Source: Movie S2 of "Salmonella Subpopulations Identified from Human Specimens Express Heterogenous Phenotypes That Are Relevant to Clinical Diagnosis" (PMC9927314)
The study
The authors pick several colonies from single patient specimens of Salmonella, then compare the isolates by serotyping, colony appearance, growth in broth, motility, biochemical tests, antibiotic susceptibility and whole-genome sequencing.

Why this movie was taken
It belongs to the microscopic comparison of isolates from one stool specimen, M378 (isolates M378-3, M378-4 and M378-5), which were typed as different serotypes. The file does not name its isolate; it is probably M378-4 or M378-5, but this is unsure. Bacteria were grown overnight at 35°C in brain heart infusion broth; 5 µL was placed on a coverslip, inverted over a ringed slide and sealed with wax. Live, unstained cells were viewed by phase contrast at ×1,000 magnification. There is one panel, with no fluorescent marker; grey levels are only optical contrast. "ApowerREC" is a screen-recorder watermark. Frame interval, real duration and scale bar are not given.

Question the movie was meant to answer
How do the bacteria of this isolate move, if at all, and how are the cells arranged in the broth?

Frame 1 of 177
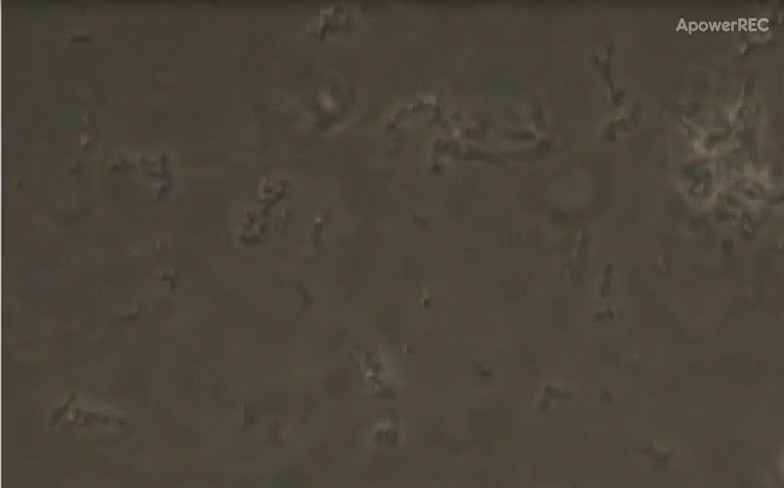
Salmonella is a Gram-negative rod that normally swims with several flagella spread over its surface. Each is turned by a membrane motor driven by proton flow; in known strains, counterclockwise rotation bundles the filaments into a run, and a switch to clockwise breaks the bundle and tumbles the cell. Well-dispersed growth depends partly on the outer envelope, where long O-antigen chains on lipopolysaccharide keep neighbours from sticking. Loss of those chains (rough cells), or adhesive curli and cellulose, can make cells clump.

The movie tests both properties in an overnight broth culture: whether this isolate swims, and whether its cells stay separate.

The population here is already strongly associated. Some rods lie alone, but many are joined end to end or at angles in short, bent or branching groups, and one large tangled aggregate holds many cells. Several cells are blurred or ringed by halos because they lie outside the focal plane, so the drop holds bacteria at different depths. The clumping suggests adhesive surfaces, or daughters that failed to part after division, but phase contrast cannot identify the cause. A single frame also cannot show motility; the coming frames must separate directed swimming from Brownian jiggling and shared drift.

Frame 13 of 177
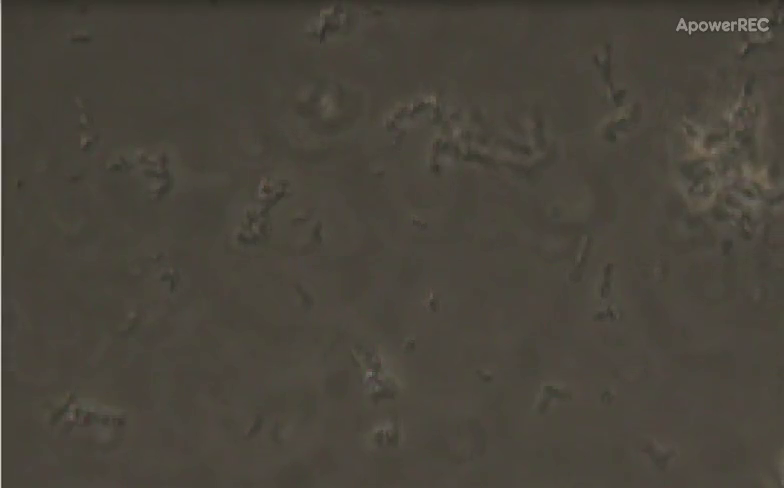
Most cells hold their places, and no rod in focus makes a clear run across the field. The large aggregate and the smaller branched groups keep nearly the same shape and position, so their cells are bound firmly to one another and many probably rest on the glass. This also argues against strong shared drift.

The looser cells move a little: a lone rod near the lower edge changes its tilt, and the free arm of the long branched group flexes while its base stays put. A small cell comes into focus beside an isolated rod near the middle clump, with no visible approach path, so it probably arrived from another depth. Such small, undirected shifts fit Brownian buffeting better than propulsion by a flagellar bundle, which would carry a free cell many body lengths in a second or so. The unknown frame interval keeps this tentative, and held cells could still have working flagella.

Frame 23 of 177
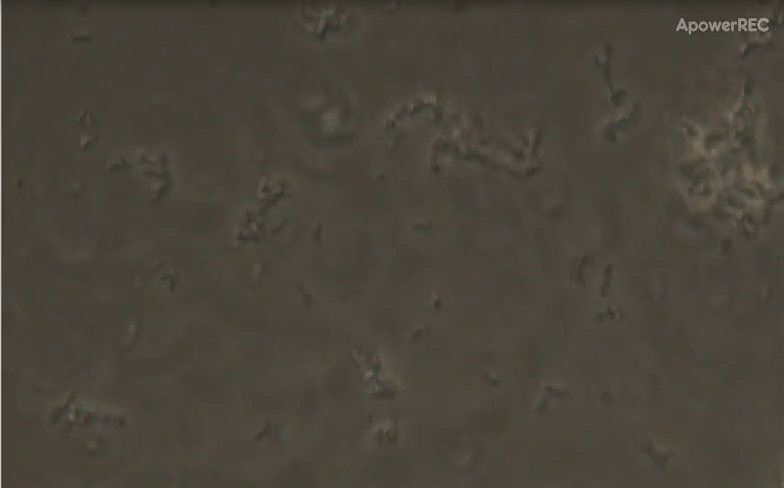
The cells still show Brownian wandering and tilting, with no swimming run. The tangled aggregate and the bases of the smaller groups stay fixed, while only free ends and loose cells shift. The long branched group's outer arm bends gradually over several frames, and its end branch shortens and sharpens as it tilts through the focal plane. The arm flexes but does not break, so its cells are linked firmly, though not rigidly.

Loose rods near the centre turn or shift by about a cell length or less. The small cell that had appeared near the middle clump moves to the clump's edge, and near the lower edge two neighbouring rods come to form a forked pair that persists through the later frames. Chance collisions between sticky surfaces could build branched clumps in this way, but the two rods may simply overlap at different depths. Whether they now stay together would tell these apart. Weak flagellar activity is not excluded.

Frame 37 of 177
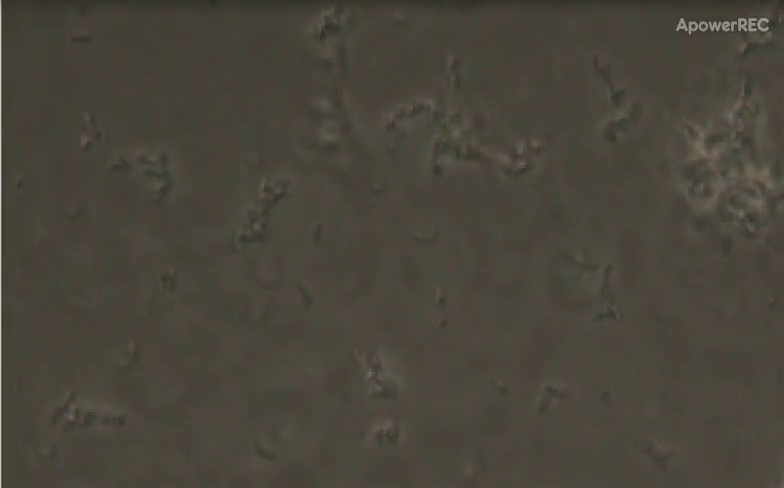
The clumps hold while two separate bodies travel toward the groups in the upper part of the field. A slender unit, probably two rods end to end, comes in from the upper edge, sharpens into focus and moves a few cell lengths toward the long branched group, nearly along its own axis. Nearby clumps do not shift with it. Its heading is steady, which unbiased Brownian wandering would rarely give, so sinking, local drift or slow swimming are all possible without a time scale.

A defocused body also emerges from behind the clump at the upper edge and starts down toward the defocused cluster beside the branched group. It lies outside the focal plane, so neither its cell number nor its depth is known.

The forked pair near the lower edge has lost its fork: one rod stays visible while its partner blurs and seems to part from it. This favours overlap or a weak contact over firm adhesion, so that pair does not support clumps growing by collision. By contrast, the branched group's end branch tilts into bright, defocused spots without detaching, showing that bonds within the established clump are stronger.

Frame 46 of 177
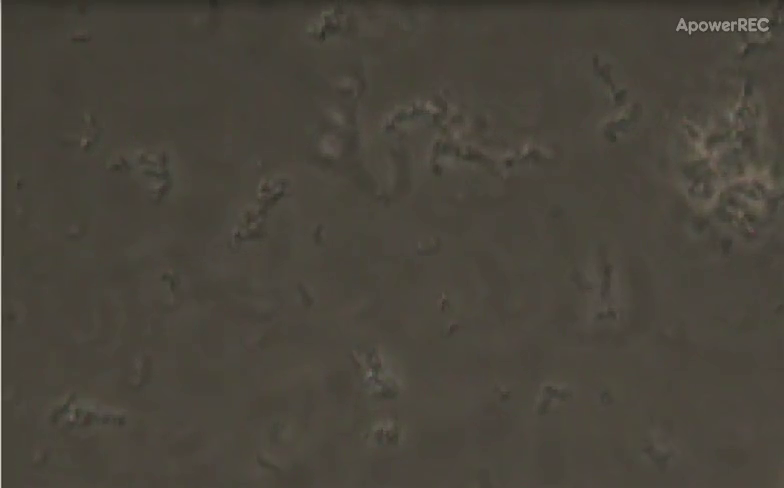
The established clumps keep flexing without breaking, and the slender newcomer has now reached one of them. It edges down toward the long branched group while holding its upright stance, then between the last two distinct views loses that stance as the end of the group's arched arm thickens beside it. It has probably swung down against the arm, though it may only have tilted out of focus over it. Lasting attachment would revive the idea that clumps grow partly by collision; the slow approach still leaves drift as likely as swimming.

The defocused body from the upper edge keeps descending and now hangs just above the defocused cluster beside the group, so that the two begin to look like one chain. A faint hooked outline below them is probably an out-of-focus diffraction pattern. The branched group's far end, recently bright defocused spots, returns to focus as a thin line still joined to its arm, so those cells had only tilted. Below the large aggregate, a defocused rod or chain beside the upright rod swings out of view, most likely by turning toward the optical axis.

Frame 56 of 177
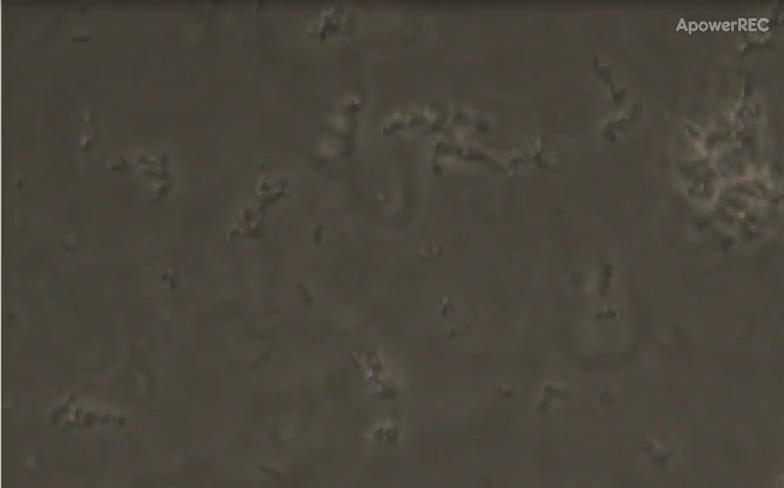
The clumped cells stay bound while their free parts swing through depth, and one defocused cluster appears to gain a member. The body that came down from the upper edge closes the gap above the cluster beside the long branched group, sharpens into a dark, knobbed end and comes to lie against it. This looks like joining, though both lie partly outside the focal plane and contact at one depth is not shown.

The branched group's arched arm flattens, and the cells at its inner end open into a short, blurred side branch that persists through the interval. The slender newcomer may therefore have stayed attached there, though these could equally be the arm's own cells tilting. The nearby hooked outline broadens and reaches farther down, probably as out-of-focus diffraction, so its apparent growth should not be read as chain lengthening.

Below the large aggregate, the upright rod and the short piece under it sit apart by the same small gap they had at the start; a blurred cell that briefly lay across that gap has moved off, so nothing has separated there. The large aggregate and most small groups hold position, which fits firm cohesion.

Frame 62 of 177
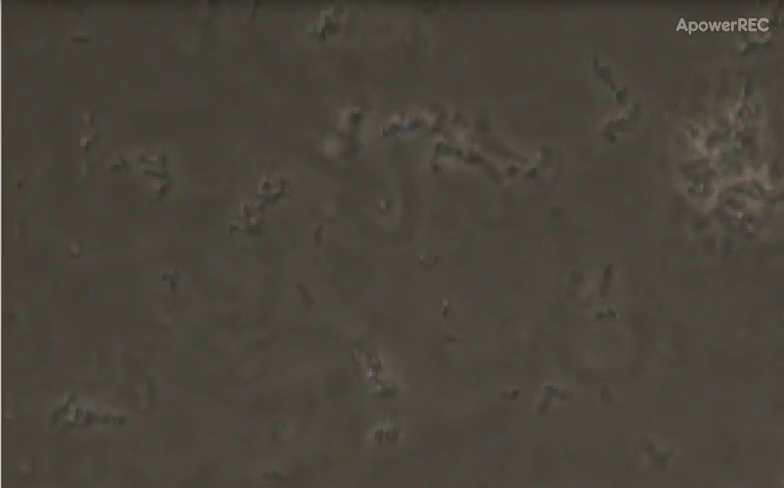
The established clumps still hold together while their free chains swing and tilt, and no rod in focus makes a swimming run. In the long branched group, the far end draws in gradually, its spread branch becoming a compact, upturned tip. The blurred side branch near the arched arm now slants toward the straight arm, almost alongside it. It remains associated with the group, which modestly favours real attachment, but its blur leaves open overlap at another depth.

The body that came down onto the neighbouring defocused cluster stays there. Its dark upper end sinks toward the bright lower cells, and the whole shortens into one group, as expected if the newcomer is attached and the joined cells tip together. Collision followed by sticking is therefore a plausible way for this group to grow, although the cells lie mostly out of focus. The hooked outline below closes toward a ring around a bright spot, best read as diffraction around a separate out-of-focus cell.

Loose rods elsewhere shift only slightly, as Brownian buffeting would produce, and the upright rod and short piece below the large aggregate keep their places.

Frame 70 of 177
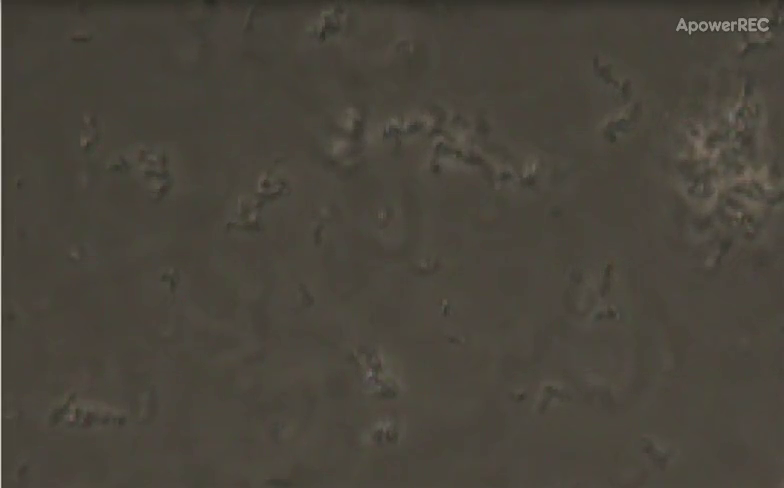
A single dark rod now enters past the upper edge and makes steady headway while the clumps stay bound. It covers about four of its own lengths toward the space above the knobbed cluster beside the long branched group, passing a paler rod that scarcely moves. A path with one heading from view to view is not what unbiased diffusion gives, but a short stretch cannot separate slow swimming from local flow.

In the long branched group, the far tip draws into a short, upright end still joined to its arm. The blurred side branch, which lay almost alongside the straight arm, shortens early in the interval and is then lost, leaving only blurred dark spots near its inner end. It may have tilted steeply or moved out of focus, so its fate no longer strengthens the case that the newcomer attached there.

At the lower margin of the large aggregate, a short projecting piece sharpens into view. No cell approaches it from outside, so it is probably a peripheral rod or chain coming into the focal plane rather than recruitment or growth. The ring around the isolated bright spot fades while the spot stays nearly in place, supporting the diffraction reading.

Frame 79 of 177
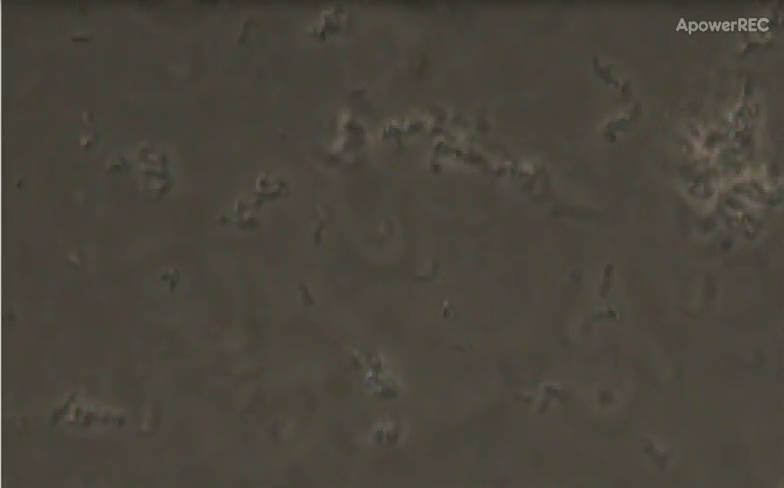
The travelling rod keeps its course while the large aggregate may be shedding a small piece. The rod advances about five more of its own lengths toward the top of the knobbed cluster beside the long branched group, staying slanted roughly along its path. Its path since the upper edge is nearly straight. Diffusion has no memory of direction, so this persistence points to slow swimming or a local current; the clumps around it are bound or resting and cannot rule out flow.

At the large aggregate, the lower part of the projection moves clear by roughly a cell length in one quick step, while a dark cell remains at the edge. The separated piece then turns upright and blurs. It was either weakly attached or a free rod overlapping the margin. One step followed by turning almost in place fits release and rotation better than a sustained run.

The long branched group's far tip leans outward, and a faint elongated shape appears beyond it, probably a cell or short chain at another depth; continuity with the tip is unclear. The neighbouring cluster changes outline as it turns.

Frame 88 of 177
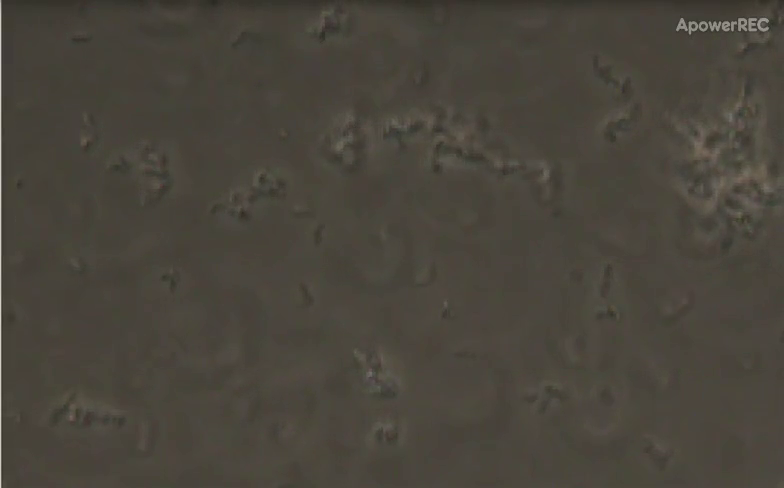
The travelling rod reaches the knobbed cluster and merges with its upper end early in the interval, after which it cannot be told from the cluster's own cells. It may have stuck, or be passing over or under at another depth.

The middle clump starts to turn as one unit: its long axis, steep until now, has tipped by some 15 to 20 degrees toward the horizontal while its cells keep their arrangement. A rigid turn of a whole clump shows that it is not glued down along its length, and that its bonds hold.

The piece beside the large aggregate stands upright at first, then swings to a slant, shifts by about its own length and becomes shorter and brighter as its depth or tilt changes. It neither returns to the aggregate nor runs away. The long branched group's far tip hooks downward but remains joined. The faint elongated shape beyond it slants, becomes an arc farther out and fades, so it is more likely a separate cell at another depth than an extension of the chain. Near the upper edge, a loose rod tips from upright to nearly flat without travelling.

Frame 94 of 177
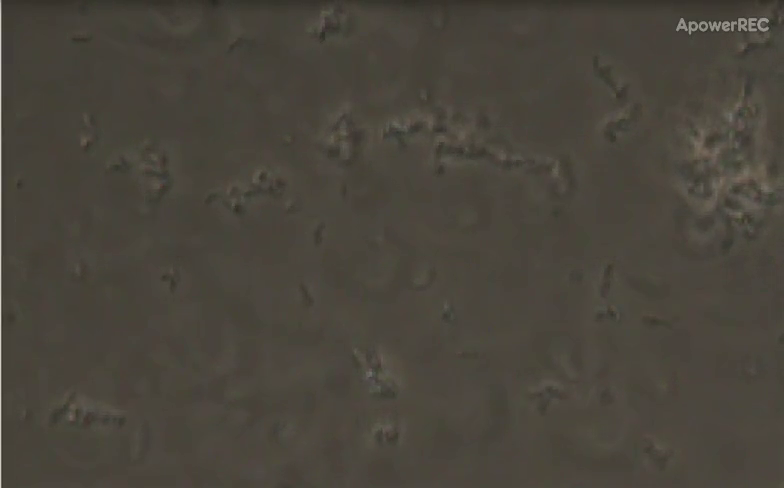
The clumps still hold, and a small dark cell now leaves the lower margin of the knobbed cluster beside the long branched group. It moves clear by about one cell length between two views, while another dark cell stays at the margin. It may be a weakly bound cell coming off, one passing out from behind the cluster, or the travelling rod that met the cluster's other end a little earlier; the views in between do not settle which. The stretch seen so far is too short to tell propulsion from diffusion.

Below the large aggregate, the rod or short chain that had probably come free, last seen bright and slanted, turns nearly flat and sharpens into a slender dark rod. It shifts only about its own length toward the upright rod and short piece, mainly rotating and changing depth.

The middle clump goes on pivoting toward the horizontal as one unit, again without losing cells. The branched group's far tip swings outward into a broader hook without detaching, so its bonds continue to withstand bending.

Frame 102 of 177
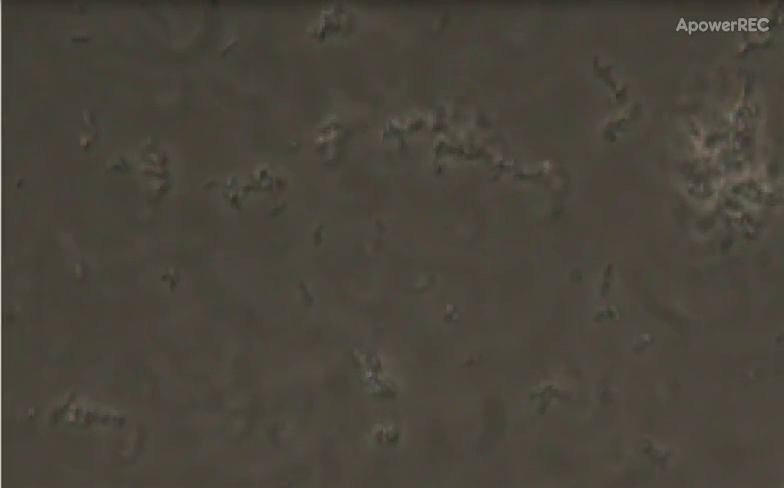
The small cell that left the knobbed cluster keeps going, covering about four of its own lengths on one heading, away from the cluster and into the open area below the long branched group. The recording repeats one view for several frames early on, so its apparent pause there is not evidence that it stopped. As it goes it swings from upright to slanted, toward its direction of travel. Diffusion has no memory from one step to the next, whatever the frame interval, so a held heading of this kind makes slow swimming or a local current likelier than Brownian wandering. It was evidently not held to the cluster by a lasting bond.

The cluster itself becomes smaller and brighter late in the interval as its upper end is lost from view, probably by tilting rather than by shedding more cells. The middle clump pivots still nearer to the horizontal. The long branched group's straight arm bends partway along, while its far hook droops and blurs, yet the chain remains joined. The piece below the large aggregate shortens and brightens after shifting about its own length, mainly turning through depth.

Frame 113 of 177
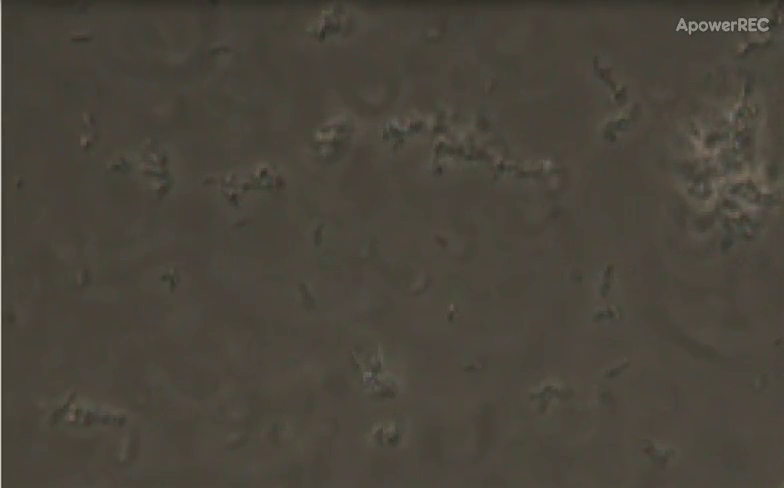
Two loose rods travel in opposite directions while the clumps hold, which argues against one shared current. The cell that left the knobbed cluster can still be followed in every distinct view: it moves another four to five of its own lengths across the open area below the long branched group, curving from a downward slant to a level course. Its body levels out as its path does, as a cell pushed along its own axis would. Slow flagellar swimming is now the likelier reading for this cell, though a flow that differs from place to place cannot be excluded.

Meanwhile a slender rod at the lower edge of the middle clump turns nearly flat and slides beneath it by about two of its lengths the other way, staying near the clump without joining it. Contact between these cells does not always lead to sticking, unless it passed at another depth.

The piece from the large aggregate moves one to two cell lengths farther off, sharpening into a slanted dark rod, which supports its having come free. The middle clump is now closest to level. The branched group's drooping hook fades, leaving a dark spot below; tilting or detachment could explain that.

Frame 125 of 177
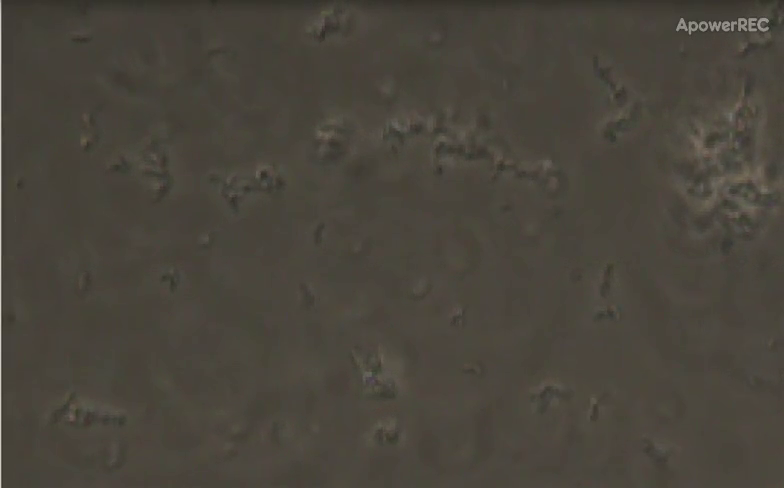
The cell that left the knobbed cluster keeps travelling, and its journey is now the longest in the movie. It advances five to six more of its own lengths, first level and then rising toward the long branched group's far end, which puts it about twelve lengths from the cluster. Its body tilts over as its course turns upward, and neighbouring rods and clumps do not move with it. Over the whole path successive steps keep nearly the same heading, which rules out simple diffusion at any frame interval. Propulsion by its own flagella is the best explanation; a curved local current is the main alternative.

The rod beneath the middle clump moves off in another direction, confirming that contact there produced no lasting bond. The piece from the large aggregate passes beside a small fixed cell, turns from slanted to flat to upright and continues downward by about its own length or two, tumbling as it goes; turning that bears no relation to its course suits passive drift better than swimming.

The clumps stay bound. The branched group's far hook sharpens again, favouring tilting over detachment.

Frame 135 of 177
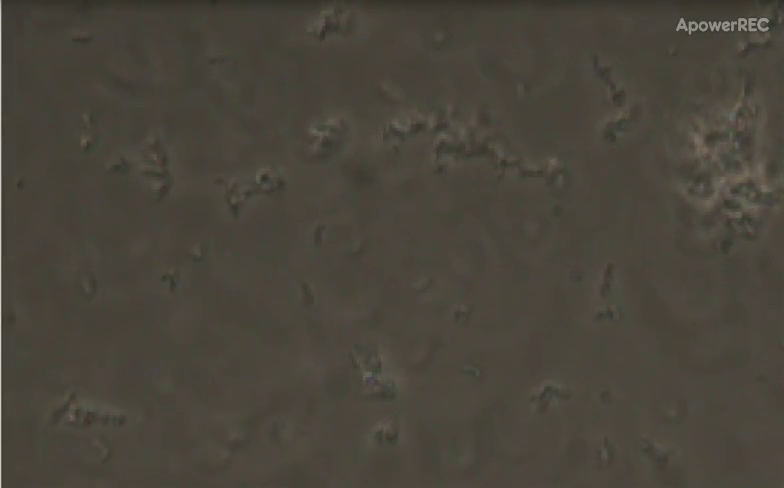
The travelling cell reaches the long branched group's far end and can no longer be told from it. It advances about one and a half more of its own lengths at first, then slips against or beneath the end of the arm and merges with the hook. It has covered about fourteen lengths since leaving the knobbed cluster, with no clear stop on the way. Whether it now sticks, or is only passing at another depth, cannot be seen yet.

The piece from the large aggregate stays traceable beside the small fixed cell: it turns slanted, then end-on and bright, then upright, while moving a little over its own length toward the lower edge. Its axis keeps changing without relation to its course, so it is probably carried or sinking.

The clumps keep their cells together. The middle clump has begun to tip back from its nearly level stance, again as one unit. The branched group's far hook draws up into a straighter, more compact end, and the knobbed cluster turns to a slanted outline, as flexible, firmly joined chains would under small forces.

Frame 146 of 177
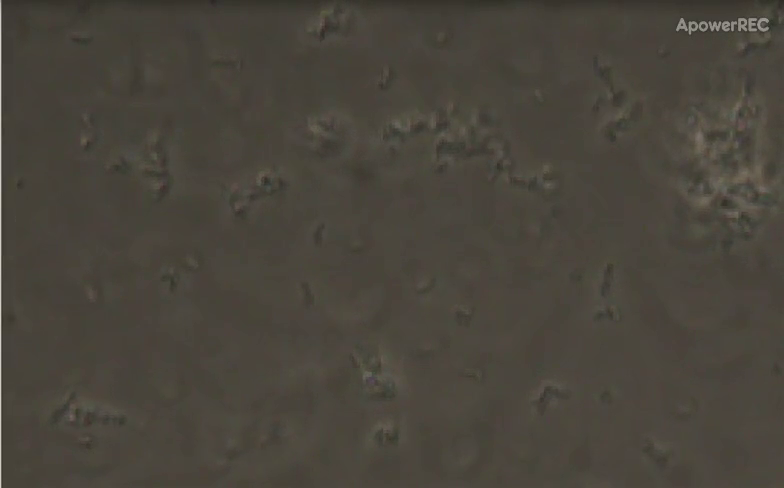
A small dark rod comes out on the far side of the long branched group's end and moves off in a nearly straight line. It covers about five of its own lengths to the bent group beside the large aggregate, its body within some ten degrees of its path, and ends at that group's edge. It resembles the cell that went in under the same end shortly before and continues that cell's upward course, so it is probably the same cell having passed by without sticking, though the crossing itself was hidden. Straight, axis-aligned travel with no companions moving alongside is the strongest sign so far of a swimming cell. Lasting contact with the bent group is not established.

The piece from the large aggregate drifts out past the lower edge, still turning. Below the lower left clump a loose rod creeps toward the clump while changing tilt. Above the branched group, a blurred, slanted rod turns upright and sharpens nearly in place, as Brownian rotation would produce. The branched group's straight arm bends more sharply before its far end yet stays joined, and the middle clump tips farther back.

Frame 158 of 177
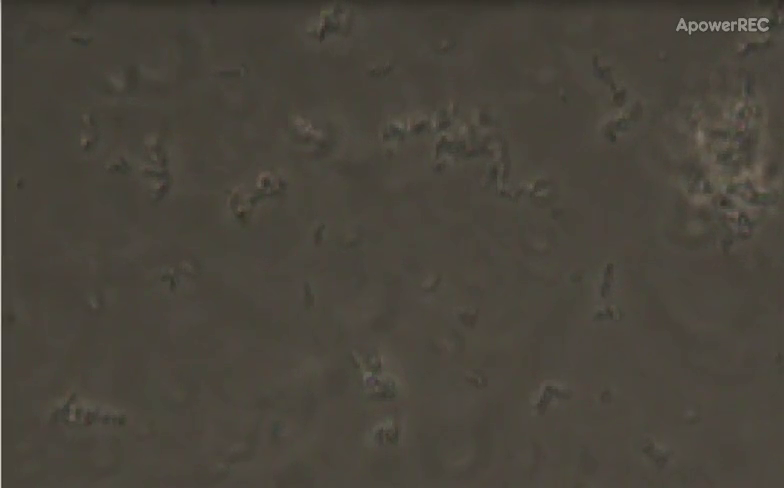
The clumps remain bound while their free parts bend, and this interval shows mostly rotation with little travel. The long branched group's arm steepens gradually, most clearly in the last few frames, into a near right-angled kink, yet its far end stays joined. Flexing without breaking again suggests firm links that act like hinges.

The rod above that group, upright at first, tips steadily until it lies nearly flat, shifting by less than a cell length; rotation without advance is what an unpropelled rod would do. On the other side of the group from its far end, the defocused knobbed cluster turns into a slanted bar and slips less than a cell length away, moving as one unit.

The cell that had travelled to the bent group beside the large aggregate disappears against that group's edge early on, so it may have stuck, hidden or changed depth. Near the lower left clump, the loose rod slips in beneath the clump's end and is lost there by the last frames. Neither loss proves attachment.

